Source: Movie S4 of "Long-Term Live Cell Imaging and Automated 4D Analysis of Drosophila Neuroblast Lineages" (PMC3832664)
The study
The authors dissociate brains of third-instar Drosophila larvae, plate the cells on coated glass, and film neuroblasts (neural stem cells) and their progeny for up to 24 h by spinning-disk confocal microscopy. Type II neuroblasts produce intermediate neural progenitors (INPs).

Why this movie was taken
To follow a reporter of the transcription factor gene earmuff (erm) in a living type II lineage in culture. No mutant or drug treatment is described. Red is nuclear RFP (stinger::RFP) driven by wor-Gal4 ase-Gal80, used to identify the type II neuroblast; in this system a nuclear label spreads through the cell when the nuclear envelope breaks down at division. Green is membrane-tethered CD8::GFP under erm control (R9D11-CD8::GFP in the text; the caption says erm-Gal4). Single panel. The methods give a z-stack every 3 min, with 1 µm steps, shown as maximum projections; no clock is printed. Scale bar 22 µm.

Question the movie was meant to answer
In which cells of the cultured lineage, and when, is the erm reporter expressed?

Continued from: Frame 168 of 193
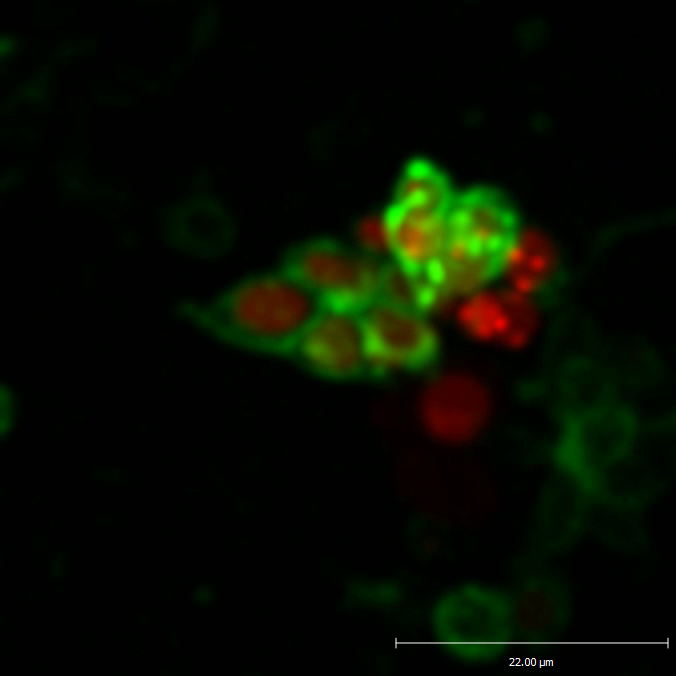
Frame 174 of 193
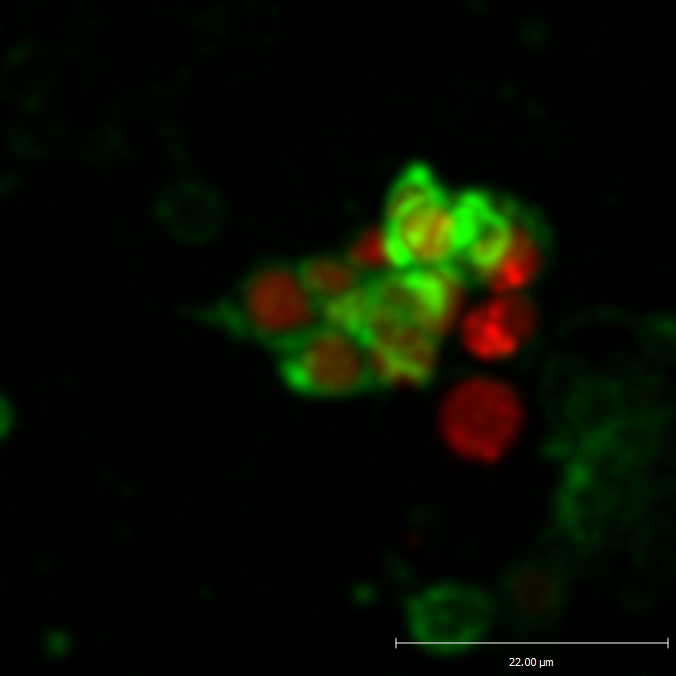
The sixth daughter, the strongly erm-positive outermost cell, enters its first division. Its nucleus is still compact at 513 minutes; at 516 its RFP has dispersed as a faint haze through the rounded, CD8::GFP-outlined cell, and it remains so at 519. Envelope breakdown therefore comes about four hours after birth, close to the 3.5 to 3.9 hours of its elder sisters, although its reporter came on much earlier relative to division than theirs.

The neuroblast is rebuilding for another cycle. Its nucleus widens from about 5.5 to nearly 7 µm between 501 and 519 minutes and its RFP strengthens, while the cytoplasmic haze fades within the first nine to twelve minutes. Import therefore clears the cytoplasm early, and nuclear growth continues. By 519 minutes RFP is grainier, with a spot back at the nuclear edge, so the spots lost at envelope breakdown probably re-form in interphase. The stem cell has no rim of its own: at 504 minutes a CD8::GFP-positive progeny cell merely extends a short protrusion over it, then pulls back.

Other erm-positive cells mainly remodel, one gathering a GFP-rich wedge at the cluster's centre by 510 to 516 minutes. The pair nearest the neuroblast, including the newborn, stays rimless. A faint GFP crescent persists along the free side of the seventh daughter, perhaps an early reporter.

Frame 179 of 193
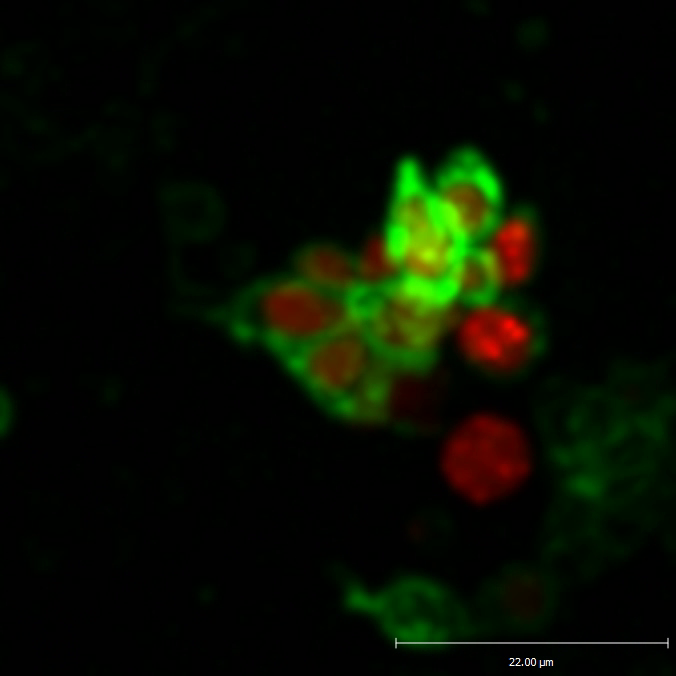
The sixth daughter completes its first division. Its RFP haze lies in the outer half of the cell at 522 minutes; by 525 RFP has gathered into a distinct round nucleus that brightens to 534, in a strongly CD8::GFP-positive cell. A small GFP-ringed cell beside the seventh daughter acquires its own small nucleus by 528, so the pair are probably a renewed INP and a ganglion mother cell.

At the cluster edge facing the neuroblast, another cell enters mitosis: its RFP nucleus is compact at 528 to 531 minutes, then disperses into a dim, broader body at 534. This is probably the INP of the third daughter. The part of it that projects beyond its neighbours has no GFP outline, so it begins a second division, about 3.5 hours after the first, still without a detectable reporter.

The neuroblast remains in interphase and rimless, with its grainy nucleus widening slightly to about 7 µm. The faint rim on the seventh daughter's free side persists, and the overlapping pair nearest the neuroblast begins to show a weak GFP edge on its outer side, so erm onset in these youngest cells is still tentative.

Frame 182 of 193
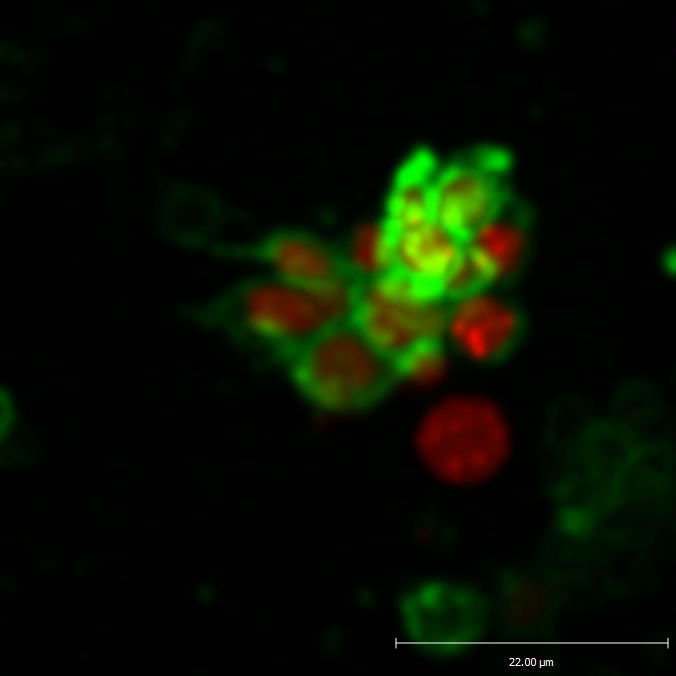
The third daughter's INP divides for the second time, 3.5 hours after its first division and still without a visible erm reporter. At 537 minutes its RFP fills a rounded cell about 6 µm wide whose free side carries no CD8::GFP; at 540 the faint haze has split into two lobes, one beneath the neighbouring INP and one toward the young daughters. By 543 a compact nucleus roughly 2.5 µm across has formed in the latter lobe beside a GFP-rich seam, probably the ganglion mother cell, while haze in the other lobe surrounds the neighbour's nucleus. Reporter expression is therefore not needed for an INP to keep cycling.

The neuroblast stays in interphase, its nucleus intact and about 7.5 µm wide nearly an hour after the last envelope breakdown, and it has no rim. The young pair nearest it, probably the eighth and ninth daughters, gains a faint but nearly continuous GFP outline from about 537 minutes, and the seventh daughter keeps a thin rim on its free side. These signals are weak, and overlap hides which member of the pair owns the membrane.

The strongly labelled progeny mainly remodel, and one cell on the far side extends a thin process by 543.

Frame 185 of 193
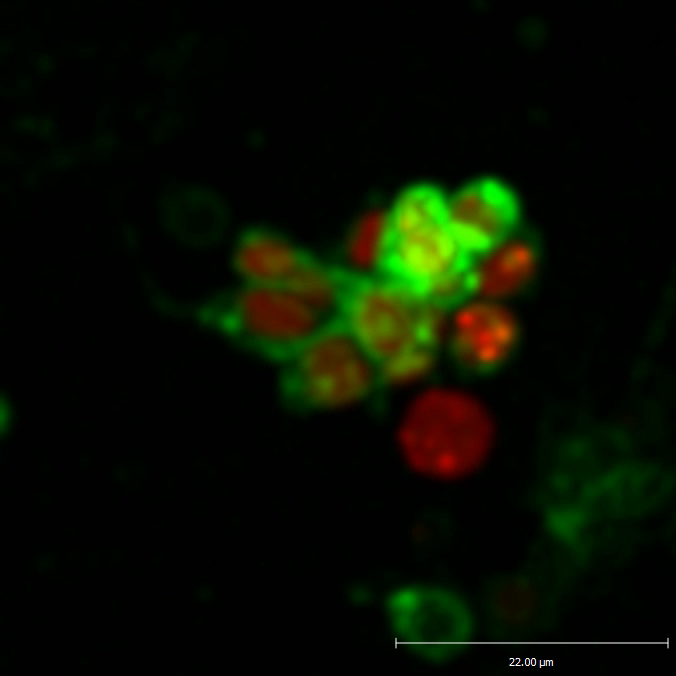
The youngest part of the lineage is probably switching on the erm reporter. The overlapping pair nearest the neuroblast had only a faint CD8::GFP outline at 543 minutes. From 546 to 552 the outline strengthens and stays along the free outer side, where no positive neighbour touches it, so at least one member of the pair makes its own GFP. If that is the eighth daughter it is about 2.5 hours old, a short lag like that of the sixth; the ninth, under an hour old, is much less likely. The seventh daughter keeps its thin outer rim.

The neuroblast remains in interphase and rimless about 66 minutes after its last envelope breakdown. Its intact nucleus is still about 7.5 µm wide, with an RFP spot now prominent at its edge.

The small nucleus that formed at 543 minutes persists, partly under GFP-positive membrane, while its larger sister stays overlapped by the neighbouring INP. The strongly labelled progeny contract into rounder shapes without visibly dividing. The far-side process seen at 543 is withdrawn by 546, and a neighbour sends out a thin, curved one by 552, so these extensions remain exploratory and reversible.

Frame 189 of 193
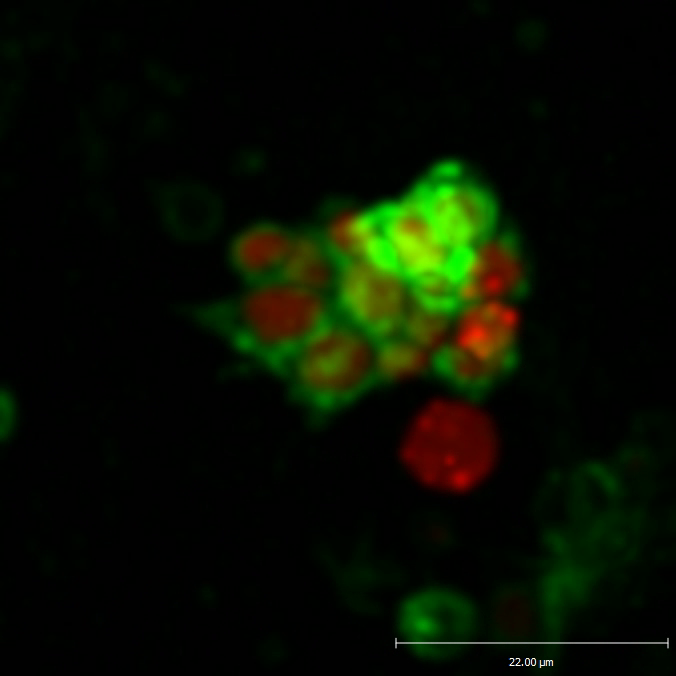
Erm reporter onset continues in the young part of the lineage, and its owner becomes clearer. At 555 minutes the pair nearest the neuroblast resolves into a bright, spotted nucleus and a dimmer, smoother one. Neither had dispersed its RFP, so these are overlapping cells sliding apart rather than a division. By 561 to 564 minutes CD8::GFP curves around the dimmer cell's free side facing the neuroblast, so the outline seen around the pair belongs at least largely to it. It is probably the eighth daughter, since the brighter nucleus is continuous with the newborn of the ninth division, though overlap leaves some doubt. The seventh daughter's outer rim also persists.

The neuroblast remains rimless in interphase, with an intact nucleus near 8 µm about 78 minutes after its last envelope breakdown, so this cycle is also long.

The strongly GFP-positive progeny spread a wedge over an adjacent RFP nucleus, then pack together, without visible division. An INP-derived cell at the cluster edge draws out a pointed foot, probably another exploratory contact with the glass.

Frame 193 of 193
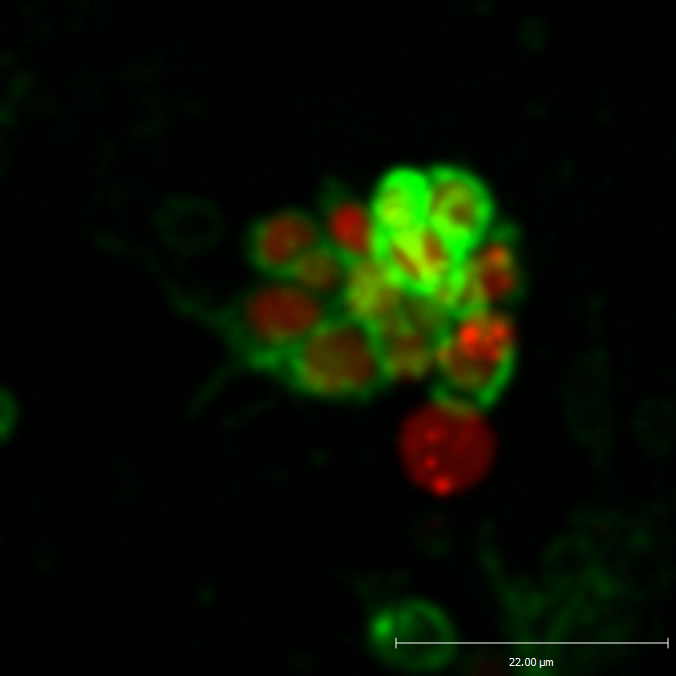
The dimmer young cell nearest the neuroblast, probably the eighth daughter, has now convincingly switched on the erm reporter. Its CD8::GFP rim brightens by 573 to 576 into a broad crescent on its free side, reaching the neuroblast. At about 2.9 hours old it has not yet divided. The spotted cell over it, probably the ninth daughter, has no membrane that can be assigned to it alone, and the seventh daughter keeps a rim on its free side. The neuroblast stays in interphase and rimless, with GFP at its edge coming from this contact. About 90 minutes after its last envelope breakdown, its nucleus is intact and near 8 µm, so this cycle is at least about as long as the previous one.

The strongly positive progeny repack into rounder cells, exposing a small RFP nucleus with little GFP of its own, without clear division. The INP-derived cell at the cluster edge extends, shortens and re-extends thin processes within minutes, probably actin-driven probing.

Across the movie, first INP divisions keep a steady schedule, 3.5 to 4 hours after birth in all six daughters that reached them. Erm reporter onset is looser: about 2.3 to 3.7 hours where it could be timed, weak in the fourth daughter and undetectable in the third even through two divisions. The neuroblast never shows it through nine asymmetric divisions, so this sequence runs without the intact niche.

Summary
A type II neuroblast renews itself while budding off small daughters, which mature into INPs and divide; most, but not all, switch on the erm reporter first. This cell, in mitosis at 0 min, completed nine asymmetric divisions by about 495 min, placing daughters mostly on one side. Its cycle took 54 to 57 minutes up to the seventh mitosis, 69 by 396 min and 90 by 486 min; no tenth mitosis had begun by 576 min.

Daughters began without detectable CD8::GFP. The eldest gained a rim from about 210 min and divided at 234 to 243 min. The second gained one by about 252 min and divided at 282 to 291 min. The third divided at 324 to 330 min with no detectable rim, and the fourth at 390 to 399 min with at most a weak one. The sixth closed its rim by 411 to 417 min and the fifth by 444 min; they divided from 456 min (fifth) and 516 min (sixth). The eighth was convincing by 573 to 576 min. INPs divided again from about 369, 468 and 534 min, cycles of roughly 2.2, 3.1 and 3.5 hours, slower than the neuroblast's.

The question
The erm reporter appears in maturing daughters and INP-derived cells, and never detectably in the neuroblast or newborn daughters. In brains, 9D11-Gal4 likewise labels mature INPs but not immature ones or the type II neuroblast [PMC2958855]. Onset comes about 2.3 to 3.7 hours after birth where it could be timed and before the first INP division in four of six cases; progeny then carry GFP, at least partly by inheritance.

The movie answers "which cells" well and "when" partly. Frames 71 to 82 show the eldest's onset and division, 84 to 98 the second's, 109 to 112 the third's unlabelled division, 131 to 135 the fourth's division, 137 to 149 the sixth's and fifth's onsets, and 186 to 193 the last. Overlap makes the fourth daughter's membrane and the youngest cells' identities uncertain. GFP accumulation delays detection, and its persistence hides any shut-off.

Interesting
1. Division timing is steadier than the reporter. The first six daughters broke down their envelopes 210 to 240 min after birth, yet the third showed no GFP on its free side then or at its INP's second division at 534 min, and the sixth turned on more than 1.5 hours before dividing. The enhancer insertion may be variegated, or erm activation may be separable from the mitotic timer. Confidence is high for the third's first division, moderate for its later identity because nuclei overlap. Follow endogenous Erm protein with a membrane marker in cells of known birth order.

2. Later-activating cells are several-fold brighter in CD8::GFP. This difference is already present at the first mitosis (fifth and sixth against first and second), so dilution by division cannot explain it alone; overlap may add some signal. Later daughters may express more or accumulate longer. Compare nascent erm transcripts and a short-lived reporter across birth order.

3. The neuroblast shrinks, from about 15 µm at its first mitosis to about 12 µm at its ninth, roughly half the volume, as its cycle lengthens. Regrowth may be failing to replace volume given to daughters, delaying mitosis. Confidence is moderate, because phototoxicity could also slow it. Measure cell volume with a membrane marker, and vary insulin and light dose.

